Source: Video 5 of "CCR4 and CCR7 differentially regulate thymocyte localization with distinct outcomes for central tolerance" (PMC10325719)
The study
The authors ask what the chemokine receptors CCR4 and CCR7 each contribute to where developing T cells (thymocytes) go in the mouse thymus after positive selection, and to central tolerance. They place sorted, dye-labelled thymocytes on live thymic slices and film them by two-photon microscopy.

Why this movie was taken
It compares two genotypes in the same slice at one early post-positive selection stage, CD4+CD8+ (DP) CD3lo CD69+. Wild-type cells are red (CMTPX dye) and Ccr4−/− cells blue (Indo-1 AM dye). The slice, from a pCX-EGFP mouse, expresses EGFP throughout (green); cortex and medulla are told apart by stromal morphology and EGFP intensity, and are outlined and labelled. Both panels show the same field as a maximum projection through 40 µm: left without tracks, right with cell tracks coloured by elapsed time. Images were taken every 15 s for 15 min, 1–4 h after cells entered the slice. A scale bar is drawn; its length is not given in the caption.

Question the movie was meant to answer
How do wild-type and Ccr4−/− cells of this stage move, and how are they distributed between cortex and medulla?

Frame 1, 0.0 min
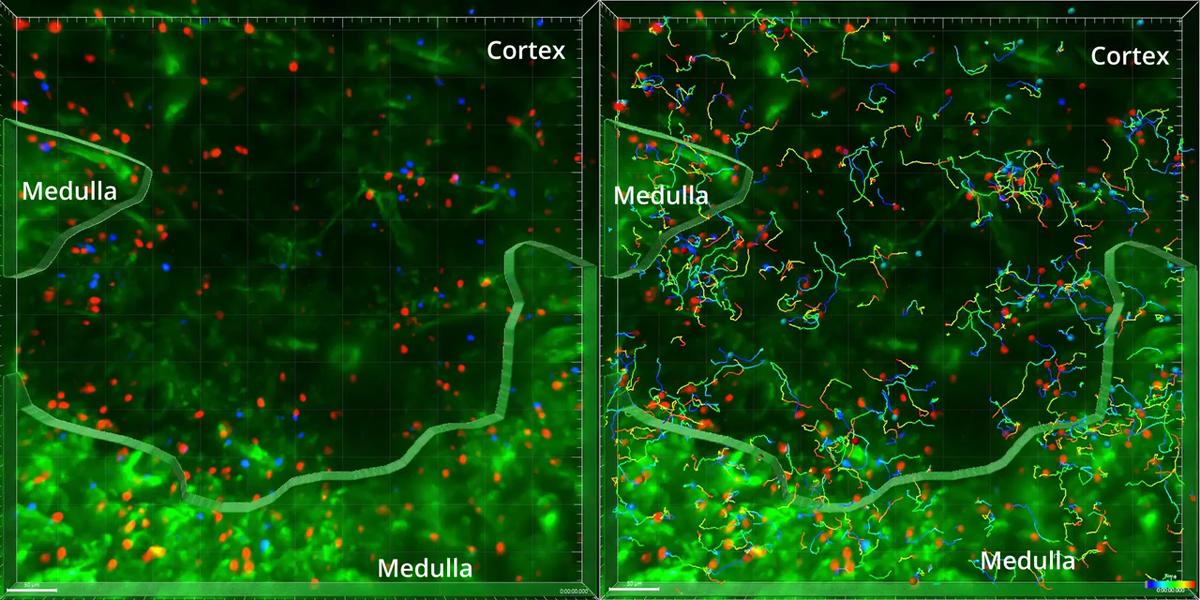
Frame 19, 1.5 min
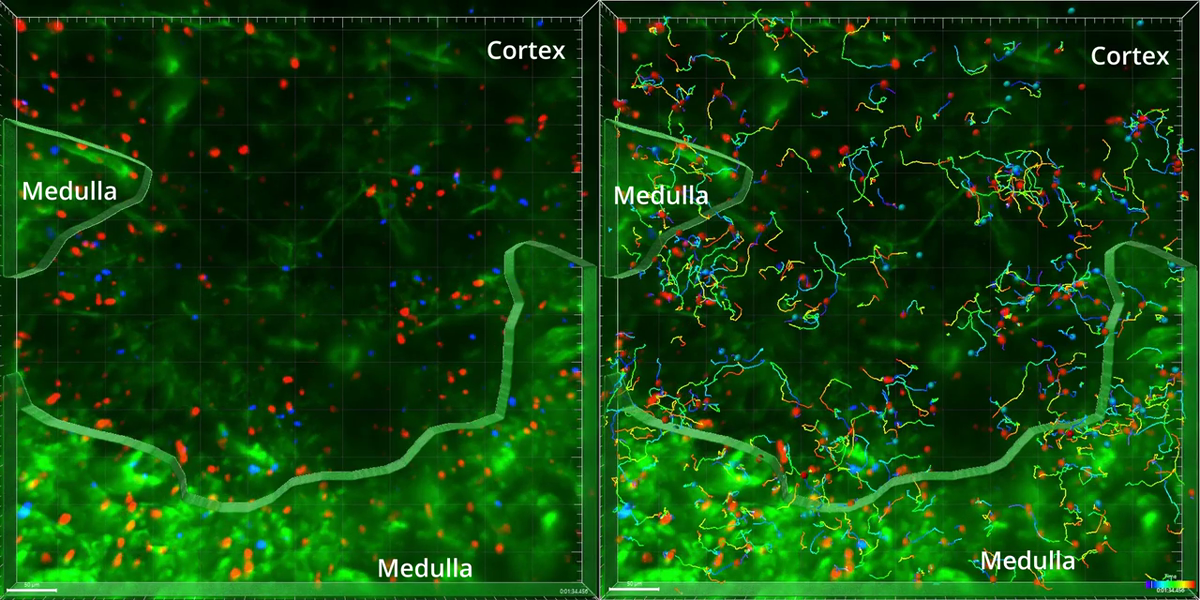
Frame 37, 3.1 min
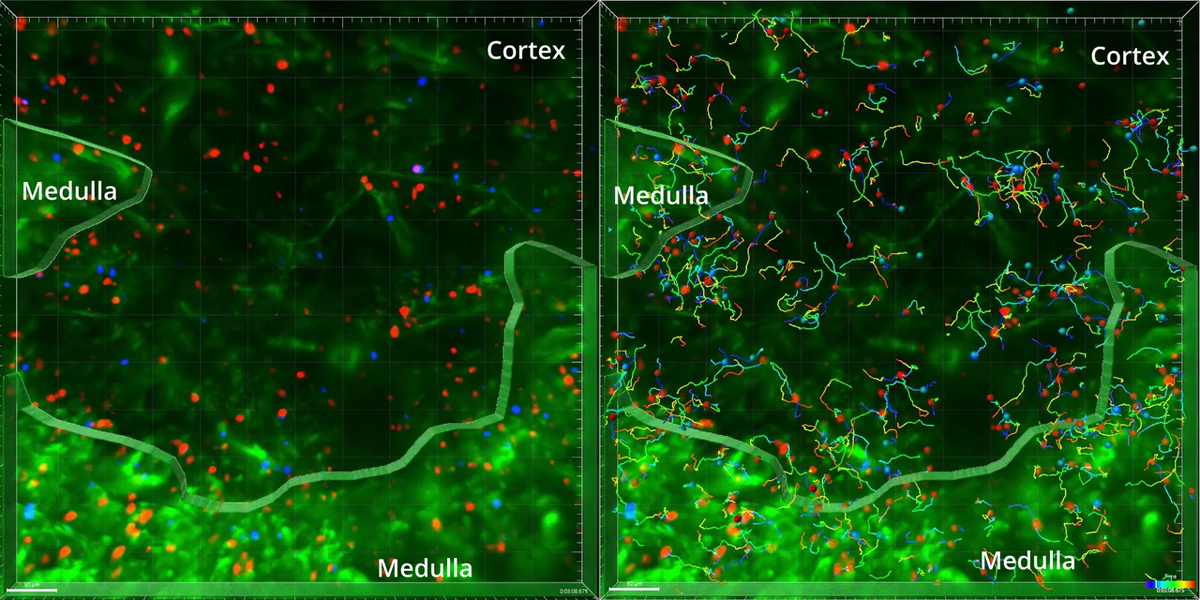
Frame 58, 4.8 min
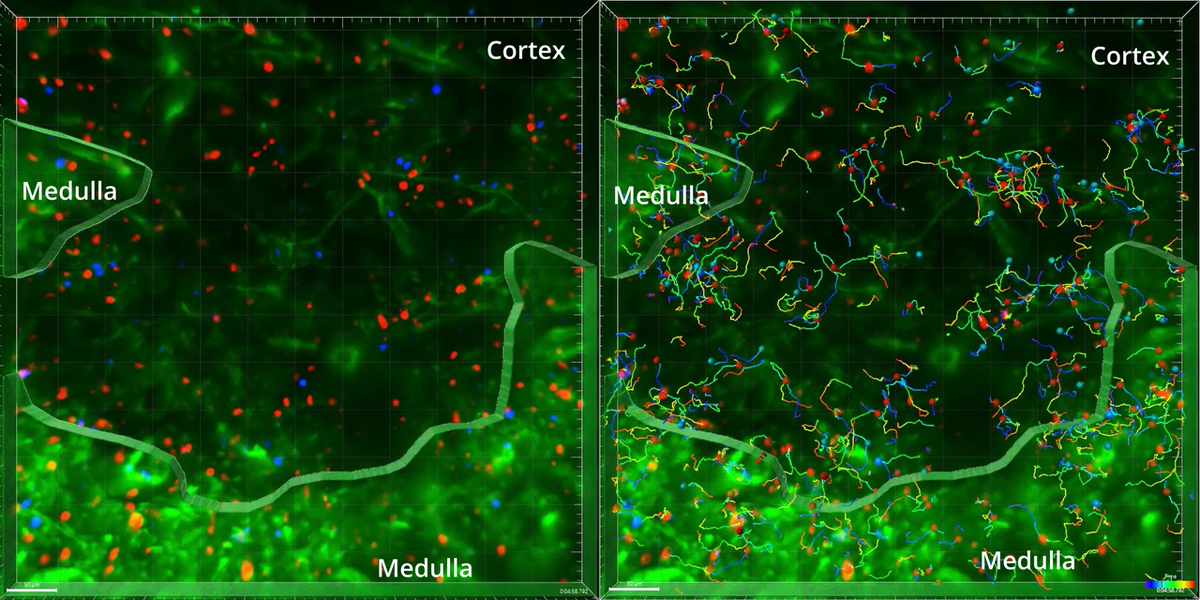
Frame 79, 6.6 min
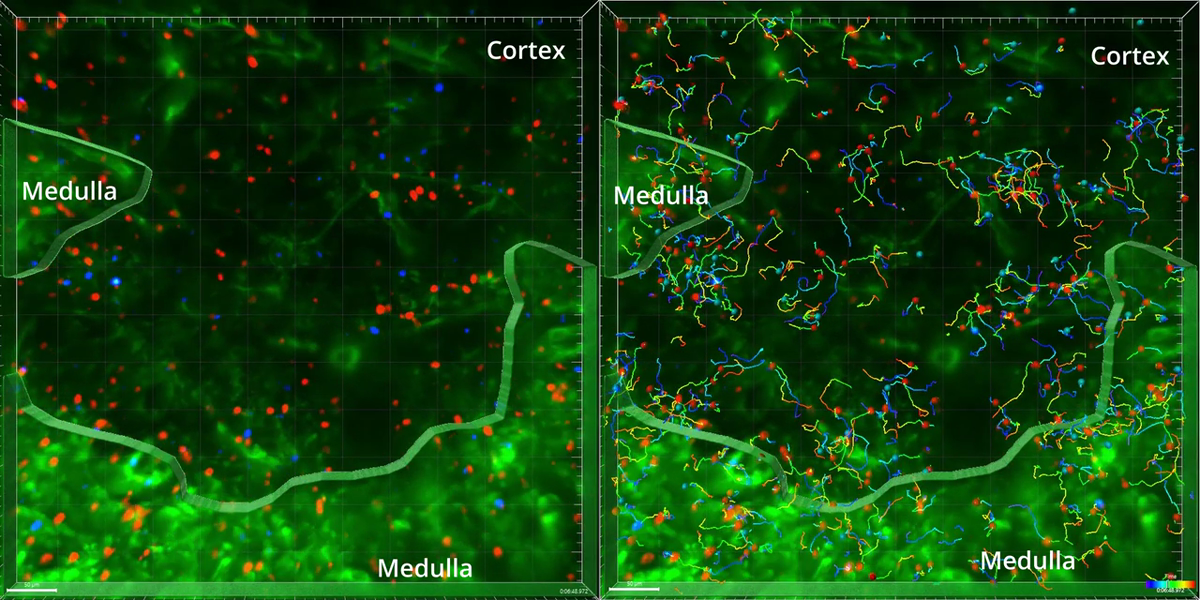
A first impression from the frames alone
One cortical spot holds Ccr4−/− signal, repeatedly paired with wild-type cells, for much of the movie. Seen: an Indo-1 signal lies at or very near this spot at about 0–0.4, 1.3–3.1, 4.8–8.1 and 8.6–11.5 min. A CMTPX signal touches or overlaps it at about 4.8–6.4, 7.7–8.1 and 9.4–9.8 min. A new overlap forms close by at 12.8 min. The notes treated these as separate short encounters, but the shared position suggests one fixed stopping site in otherwise sparsely occupied cortex. Known: thymocytes arrest on cells that present agonist peptide, including cortical dendritic cells. Inference: a hidden presenting cell or adhesive foothold may capture passing cells without CCR4. A single slow mutant met by passing wild-type cells would also fit.

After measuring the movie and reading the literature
One wandering mutant thymocyte, not a capture site
The spot that seemed to attract mutant thymocytes again and again is best explained by one mutant cell moving at ordinary speed on a small looping path, near two normal cells that lingered beside it.

Depth cannot be tested in this projection, so what follows concerns positions in two dimensions, for one mutant cell in one movie.

The first reader saw mutant (blue) signal come and go at one cortical place, with wild-type (red) cells touching it, and suggested a fixed stopping site. The place is real, at about (211,316) px beside a small EGFP fragment. Blue is within 12 px for 63% of the movie, and blue with red for 43%, near the top of cortical positions, although six other places match the joint value.

The visitors, however, are not a series. A blue cell enters from about 28 px away, dims near 4 min as a red cell appears beside it, returns within about 10 px, and stays to the end. A tracker bridging three missing points gives two segments; bridging five gives one track. A new blue track would start so close by chance about 1.8% of the time, and the authors' own track line has time colours running through the break. One cell is therefore likely, but inferred. The listed visits mostly reflect brightness changes, which mobile blue cells generally show and immobile ones do not. Depth drift is the likely cause, untested; Indo-1 dimming with calcium is possible.

The cell is not arrested. Among 33 mobile cortical mutant tracks its speed is median, and 36-45% have as small a five-minute displacement. Over ten minutes it is more confined than most, in the lower 20-36% of 12-15 long tracks, which counts mildly against calling it wholly average. The reader's fallback, a single mutant met by wild-type cells, is nearly right, except that it is not slow and two red cells linger rather than many passing.

Its proximity to red exceeds random placement and 94% of its own time shifts. Yet it was chosen for looking unusual: the best of 33 time-shifted tracks reaches its level in 81% of shifts, and contact pooled over all 33 is no higher than shifted (0.142 against 0.148). Other movies have similar-looking cases, on a coarse screen the focal cell itself would not pass.

The paper draws these tracks and plots speed and straightness similar to this cell's; I found no stopping site discussed in what I read. The nearest paper opened, PMC3660248, describes true arrest on added antigen, which is not seen here. A hidden niche or adhesive pair remains possible, but the evidence favours one tortuous path made to look like repeated capture by fading, sparse frames and projection.

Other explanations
1. Hidden presenting cell or adhesive foothold capturing passing cells: about 6%. For: 3 cells linger in about 25 µm; blue is near (204,319) twice. Against: 1 mutant rather than a series, average speed, no visible anchoring cell. No marker or depth, so not excluded. 
2. Adhesion between the mutant and one or both wild-type cells: about 6%. For: its two pair durations (5.25 and a hand-joined 6.25 min) are among the longest of 85 pairs. Against: separations range from about 2 to 16 px, and pooled red contact equals the time-shifted level. 
3. Two mutants, one replacing the other at 3.5-4.75 min: about 5%. Against: a check linking and line colours; not proof. 
4. Dead or dye-filled cell, or colour bleed: under 3%. The cell moves normally and the colours separate repeatedly. 
5. A calcium rise dimming Indo-1, since only the low-calcium band was collected, could explain the fades; it is untested and can accompany any of the above.

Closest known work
PMC10325719 (source, passages and figures opened): same cells and field; reports mean speed and straightness, not this spot. 
PMC3660248 (passages opened), the nearest: cortical thymocytes arrest within minutes of added agonist peptide, and it cites confined medullary migration with serial dendritic-cell contacts. Same: prolonged local stay in thymic slices. Differs: there cells stop after a known antigen; here 1 cell keeps average speed, with no known antigen. 
PMC6525199 (one passage opened): activated thymocytes slow and move more tortuously. Differs: calcium and identified presenting cells imaged. 
PMC4528182 and PMC6277225: search results only, not opened. 
What is left as new: nothing beyond a description of one cell's path.

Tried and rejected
Repeated independent visits: rejected in favour of one track. Exceptional confinement: not found at 5 min, lower 20-36% at 10 min in few tracks. My first comparison, which placed it exactly at the median, included immobile tracks and is replaced by the mobile-only one. Exceptional site occupancy: high, but selected and reached at 6 other places. Pairing: the focal track alone is in the top 6% of its own time shifts, but not exceptional as the best of 33, and pooled contact shows no excess. Bleaching or display flicker: immobile blue cells are steady. Sensitivity: the method does find immobile cells (15% of blue tracks). Red 2 could not be linked automatically.

